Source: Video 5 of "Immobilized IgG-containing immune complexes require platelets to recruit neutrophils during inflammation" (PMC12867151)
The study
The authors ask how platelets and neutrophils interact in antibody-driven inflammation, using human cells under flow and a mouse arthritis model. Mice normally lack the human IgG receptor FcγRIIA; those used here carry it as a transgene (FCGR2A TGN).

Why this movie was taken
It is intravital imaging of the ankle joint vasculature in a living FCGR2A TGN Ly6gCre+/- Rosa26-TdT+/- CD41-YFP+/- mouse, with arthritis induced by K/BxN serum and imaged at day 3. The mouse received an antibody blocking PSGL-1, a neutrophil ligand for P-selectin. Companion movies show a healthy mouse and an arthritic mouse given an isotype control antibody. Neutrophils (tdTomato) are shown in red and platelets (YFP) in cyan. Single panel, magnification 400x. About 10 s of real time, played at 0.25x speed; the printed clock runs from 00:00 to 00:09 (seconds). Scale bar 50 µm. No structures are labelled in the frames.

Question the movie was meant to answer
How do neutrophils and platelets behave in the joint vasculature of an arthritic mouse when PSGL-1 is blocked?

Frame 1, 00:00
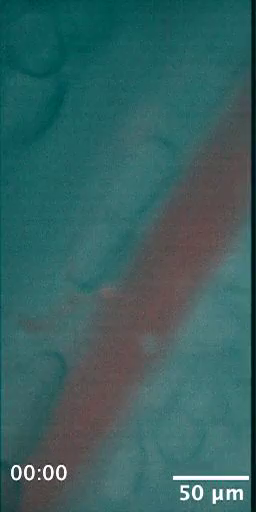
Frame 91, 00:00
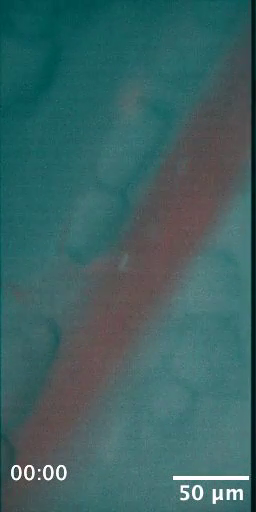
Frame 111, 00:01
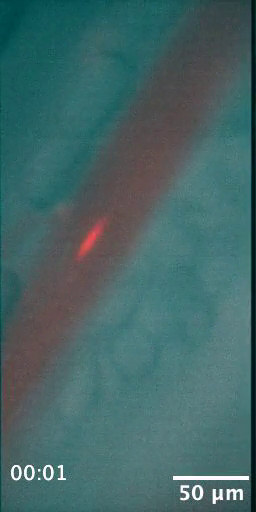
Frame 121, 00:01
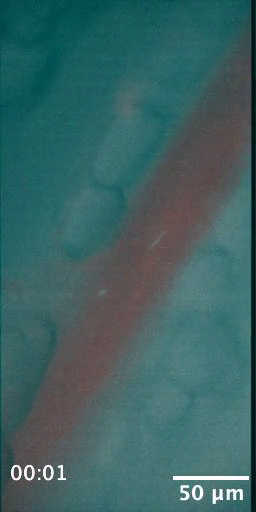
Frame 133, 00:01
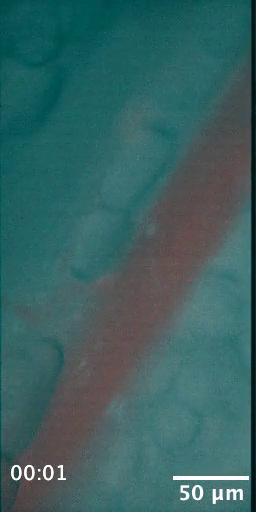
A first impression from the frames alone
The venule holds no bright arrested, crawling or emigrated neutrophils, although arthritis has run three days. Seen: every bright tdTomato cell in the movie is in fast transit, and no bright stationary cell appears on the wall or in the tissue in focus. Established: PSGL-1 mainly supports tethering and rolling. Cells already arrested through integrins, or already in the tissue, need not leave when PSGL-1 is blocked, and E-selectin has other neutrophil ligands. Per the notes, the isotype companion vessel has about 13-16 bright neutrophils in view. Inference: a clean wall needs more than lost new capture. Either the antibody acted long enough for earlier adherent cells to leave, or PSGL-1 also sustains adhesion (for example through platelet P-selectin signals), or this vessel was never strongly recruiting. The first two readings differ in mechanism.

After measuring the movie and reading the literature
Blocked from day zero, vessel never gathers neutrophils
With the neutrophil sticking molecule PSGL-1 blocked, no bright neutrophil sits still in this one joint vessel during 10 seconds, but the paper already counts this effect, and its methods say the blocking antibody was given daily from the first day of disease, so there is no need to suppose that stuck cells were released.

What cannot be tested comes first. There is one anti-PSGL-1 movie, of one vessel, for ten seconds, with no image from before the antibody and no z-stack. Neither cause nor the wider tissue can be settled from it.

What is seen: after three days of antibody-driven arthritis, an inflamed joint venule would be expected to carry neutrophils stuck to its wall. Here, bright red cells only pass by. Seven well-linked tracks ran at 788-1,759 µm/s, none rolling. Zero fixed, cell-sized red objects passed a test in four rest periods; the same test found 17 in the isotype movie. Artificial arrested cells added to the movie were recovered at under a quarter of the brightness of the transit cells, and when moderately blurred, but not when strongly blurred.

Two dim features go against a completely empty field. One is a small fixed spot on the wall where a side capillary joins. The other is a diffuse red patch in the tissue that moves with it and sharpens as the focus shifts. Both are under a sixth as bright as a passing neutrophil, and either could be a dim or defocused one. So 'no bright arrested cell' stands; 'no emigrated cell' is untested beyond the tissue in focus.

The interpretation fails on its premise. It supposed that arrested cells were there before the antibody, so a clean wall would need their release or a holding role for PSGL-1. The supplementary Methods say that mice for intravital imaging received the antibody every day since day 0. Capture was blocked throughout, so there need never have been a population to release. The paper's joint counts under prophylactic block are near zero, and swelling is already lower at day 3, though those are other groups of mice. Lost capture is sufficient; that it is the actual cause is inference. Signalling from PSGL-1 to adhesion, known in cremaster venules (PMC4859536), could contribute, and this vessel may simply have been a weak site.

The paper reports the result. Its text says the interactions were completely absent, and Figure 6D plots fewer rolling and adherent neutrophils and more free-circulating ones. The plot is less absolute than the text, since some treated regions still have adherent or rolling cells. Whether acute block clears already arrested cells from a joint venule remains a fair experiment, on which this movie is silent. This is a real, expected and published result, read with the wrong dosing schedule.

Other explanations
(1) Earlier adherent cells detached after the antibody: about 3% as main cause. For: therapy from day 3 lowers swelling over days (Fig 5C). Against: the imaged mice were dosed from day 0.
(2) PSGL-1 also signals or sustains adhesion: about 5% as main cause, 20-30% as a contributor; untested here. For: P-selectin binding alters integrin conformation, and blocking after onset lowers stable platelet-neutrophil contacts in cremaster (PMC4859536). Against: nothing in this movie isolates it.
(3) This vessel was weakly recruiting by chance: about 10% as main cause for this clip. For: the isotype clip is another mouse and a crowded site, not a matched pair. Against: blinded counts over several regions and mice go the same way.
(4) Display or focus hides cells: about 2% as the main cause for in-focus cells. For: display scaling differs, and features (a) and (b) could be dim or defocused neutrophils. Against: synthetic cells at under 1/4 brightness are found. For strongly defocused cells this stays open.

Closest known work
Nearest: PMC12867151 itself (opened): same result, reported and plotted; nothing is left as new.
PMC4859536 (opened): mouse cremaster with CCL2, antibodies given after onset, remeasured at 5 and 45 min; P-selectin/PSGL-1 block lowers stable contacts between adherent platelets and neutrophils. Same pathway and close to the proposed test; differs in tissue, stimulus and acute dosing. What is left open is that before/after test in an arthritic joint.
PMC9025114 (opened): review of selectin and PSGL-1 signalling to integrins.
PMC3849276 (not opened, abstract): PSGL-1 ligation raises beta-2 integrin adhesion in HL-60 cells.
PMC1257424 (not opened, abstract): collagen arthritis is accelerated without endothelial selectins; a contrasting model.

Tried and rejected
First registration script returned nothing; the second had spurious jumps, so final counts use raw medians of four rest windows. The first transit detector gave many false hits during the tissue shifts; tracks were redone without them, so a rolling cell seen only during a shift would not be in the tracks, though none showed in the single-frame check. My first draft attributed a shift-epoch detection to the wall spot alone; re-measurement showed a second dim patch in the tissue. Neither feature could be settled as neutrophil or not. Searches for acute PSGL-1 block releasing arrested cells in joints found no direct case among the results shown.

